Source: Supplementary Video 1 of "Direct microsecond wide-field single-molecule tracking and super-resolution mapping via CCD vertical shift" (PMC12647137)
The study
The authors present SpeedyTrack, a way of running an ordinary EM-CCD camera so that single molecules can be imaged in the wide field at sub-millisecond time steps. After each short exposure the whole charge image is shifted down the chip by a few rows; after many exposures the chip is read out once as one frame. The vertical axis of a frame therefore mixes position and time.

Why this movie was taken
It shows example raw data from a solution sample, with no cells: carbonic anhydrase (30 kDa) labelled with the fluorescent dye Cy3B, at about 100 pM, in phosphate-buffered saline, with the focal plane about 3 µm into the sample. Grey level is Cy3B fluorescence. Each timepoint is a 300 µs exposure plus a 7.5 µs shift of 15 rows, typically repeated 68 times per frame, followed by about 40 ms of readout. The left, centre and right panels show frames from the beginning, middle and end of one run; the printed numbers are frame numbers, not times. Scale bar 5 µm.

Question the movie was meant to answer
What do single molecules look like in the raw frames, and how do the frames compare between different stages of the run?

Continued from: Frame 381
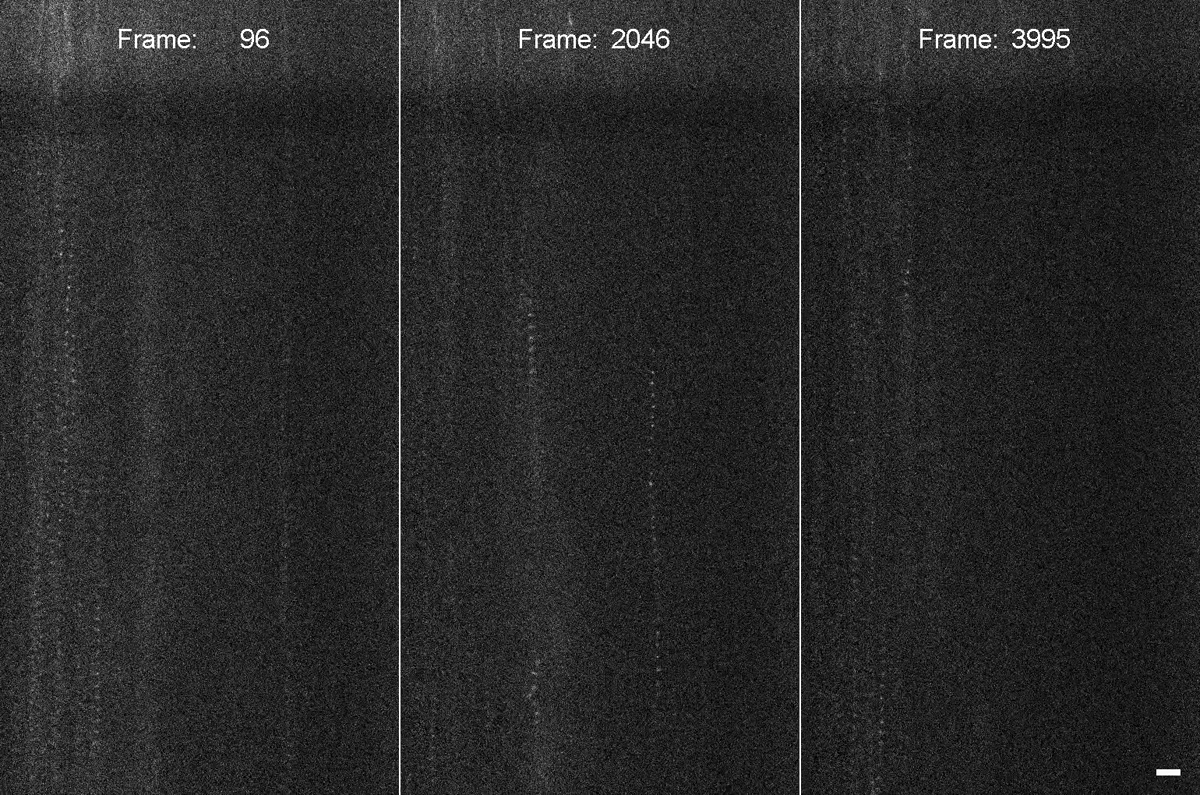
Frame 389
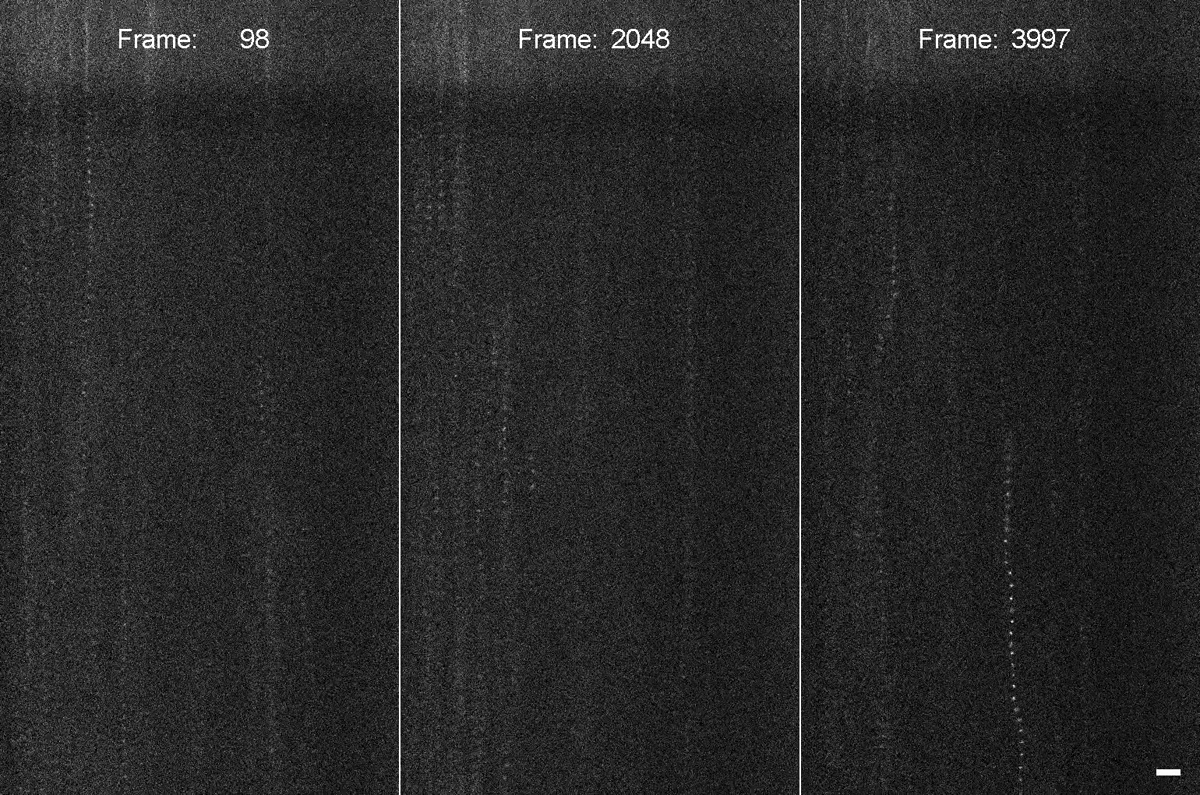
Diffusion is still delivering bright carbonic anhydrase at the very end of the run: frames 3996 and 3997 hold strong strings, while the early frame 98 is faint just after a crowded frame 97. The late stage is therefore short of molecules on average, not devoid of them, and Cy3B on arriving proteins is no dimmer. That favours loss of whole fluorescent proteins from the sample over fading of each dye or weaker illumination.

In frame 3997 one protein stays visible for about 9 ms, drifting nearly 3 µm sideways. That is about twice the 1.3 µm typical of free diffusion, but possible for one molecule, and it argues against retention at a surface. It is already in focus when the frame's record begins, so its stay is a minimum, and its blurred last dots suggest it then left focus.

Frame 3996's bright string dims, then resumes, shifting 3-4 µm within about 8 ms, so two proteins or a faster free dye are likelier than one carbonic anhydrase. In frame 2048, several short strings 2-6 µm apart follow closely or overlap, probably independent proteins.

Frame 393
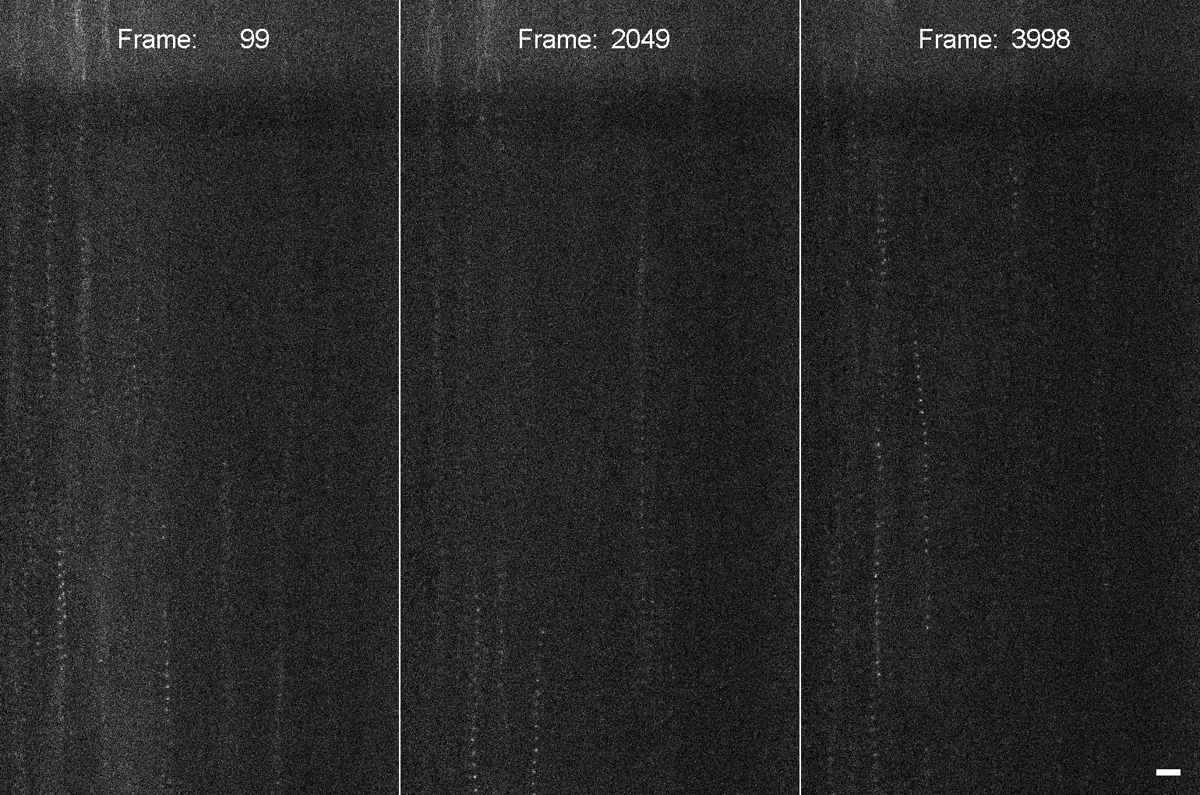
Diffusion has refilled the focal slice at all three stages: frames 99, 2049 and 3998 each hold several clear strings. Frame 3998 is the third well-occupied late frame in a row, so carbonic anhydrase has clearly not run out. Over the stages as a whole, though, late frames still show only about 40% as many strings as early ones, so a run of full frames here marks chance clustering or a partial recovery, not the absence of loss.

In frame 3998 two proteins about 10 µm apart overlap in time. One drifts about 2.5 µm over roughly 8 ms, twice the typical 1.2 µm; the other drifts under 0.5 µm over about 7 ms. Such spread is expected of random walks, so neither string alone proves free dye or adsorption. The straighter one begins abruptly, suggesting that Cy3B switched on or that the protein crossed the edge of the imaged strip.

In frame 99 one string briefly becomes two alternating rows about 1 µm apart, probably two overlapping proteins. Frame 2049's broad lane, about 15 ms long with little drift, is probably a slightly defocused protein, though slower motion or a handover could explain it.

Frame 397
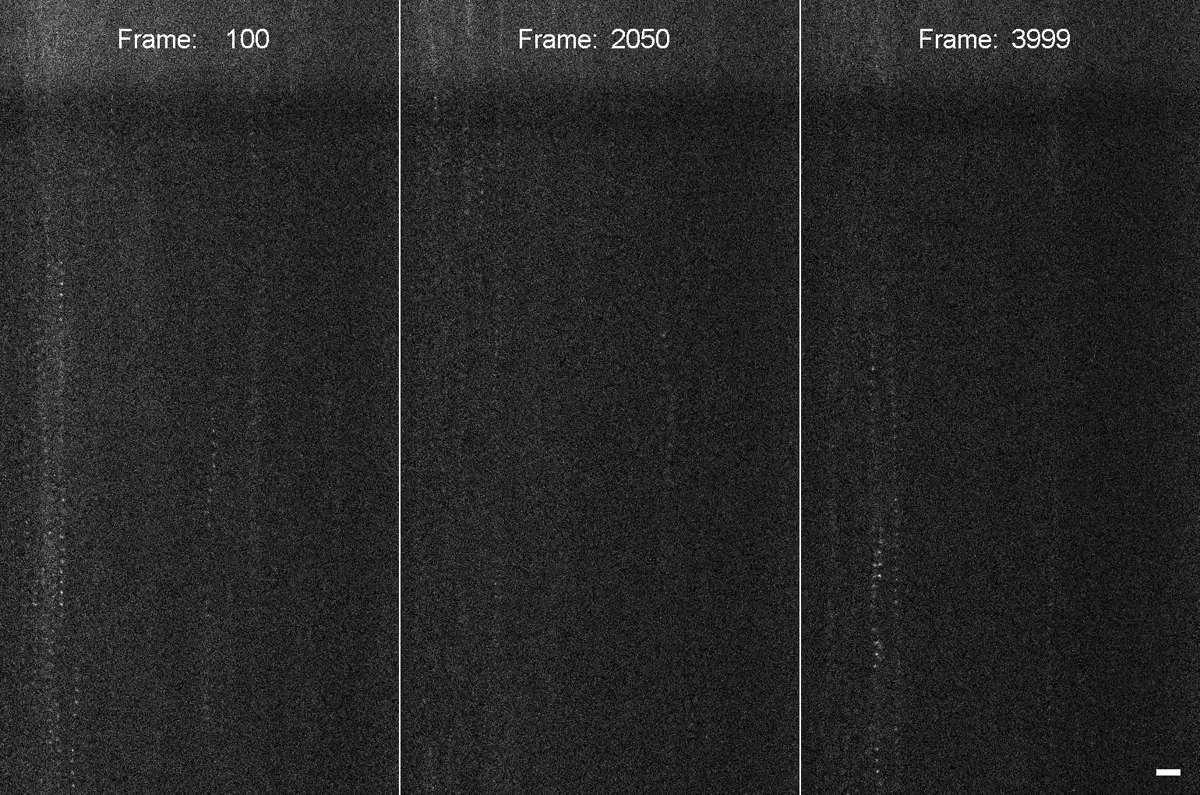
Diffusion keeps supplying carbonic anhydrase to the end: frame 3999 still holds bright strings, while mid-run 2050 has only short, faint ones. Neighbouring frames differ widely by chance, but the stages differ too. Early, middle and late frames average about 6.5, 4.8 and 2.7 clear strings, with no change in dot brightness, so fewer detectable proteins were in reach at the end. Adsorption to the glass and bleaching are the likely causes; the movie does not separate them.

In frame 3999 two strings run about 4 µm apart for several milliseconds, most simply two proteins. The brighter one shows dots side by side in places, so it may itself contain overlapping molecules. In frame 100 one string ends and another begins about 2 ms away and nearly 3 µm to the side. One protein would typically move about 0.6 µm in that gap, so a second molecule is likelier.

Frames 100 and 3999 each have a string close to the lateral position of one in the preceding frame. A lingering or returning protein is possible, but early and late strings recur in place from frame to frame no more often than chance, so separate arrivals in this better-detected region suffice.

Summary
Carbonic anhydrase diffuses freely in buffer, and thermal motion carries each Cy3B-labelled protein into and out of a thin focal slice. A visible molecule is sampled every 307.5 µs and appears as a string of dots, with older exposures lower. Sideways wander reports Brownian motion, while the spacing is mostly imposed shift. Lateral displacements give about 95-115 µm²/s at every stage, near the roughly 90 µm²/s expected for a 30 kDa protein. Over 6 ms the spread of wander matches a simulated random walk, so adsorbed or aggregated molecules are not needed.

Dots that blur into haze suggest axial movement. Abrupt beginnings are as common as abrupt ends, so reversible Cy3B switching, or crossing the edge of the imaged strip, probably matters more there than irreversible bleaching. Some long strings were probably handovers between proteins (1998, 2033).

At about 61 ms per frame cycle, frames 1, 1951 and 3900 lie near 0, 2 and 4 minutes, if frames ran continuously. Occupancy in one frame does not predict the next, so each frame is nearly a fresh sample.

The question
Single proteins appear as strings of regularly spaced dots: sharp and bright in 1994, partly blurred in 83, and hazy in 96. Overlapping molecules form parallel or alternating rows, as in 99 and 3999. Proteins still fluorescing during readout leave continuous streaks at the top.

All three stages show the same kinds of string, with equal dot brightness and similar diffusion, but not the same number. Clear strings average about 6.5, 4.8 and 2.7 per frame early, mid-run and late; after matching noise, string dots still fall by more than half. The diffuse background falls too, by roughly a third. Single frames scatter widely (1970 crowded, 1971 faint; 3923 sparse, 3925 crowded), so the decline shows only in averages. The late stage is lowest around 3950-3974 and fuller in its last 25 frames.

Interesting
1. The number of detected proteins falls by more than half in about four minutes while each stays equally bright and mobile. Loss of fluorescent protein, by adsorption to glass (known in other dilute samples, PMC9650645) or bleaching, fits better than dimmer illumination; focus drift is not excluded. High confidence in the decline, low in its cause. Test: add blocking protein, pause the laser mid-run, and refocus at intervals.

2. Strings break for 1.5-3.5 ms without clear haze and resume in line (5, 7, 45, 85). Cy3B may enter millisecond dark states, which would make residence times look too short. Moderate confidence, since second molecules could mimic this. Test: vary laser power and oxygen or triplet quenchers, and compare with immobilised protein.

3. Some strings shift 2-5 µm within milliseconds (3, 2030, 3996). Residual free Cy3B could diffuse this fast, but two proteins are at least as likely. Low confidence. Test: dilute further, repurify the conjugate, and run a dye-only control.

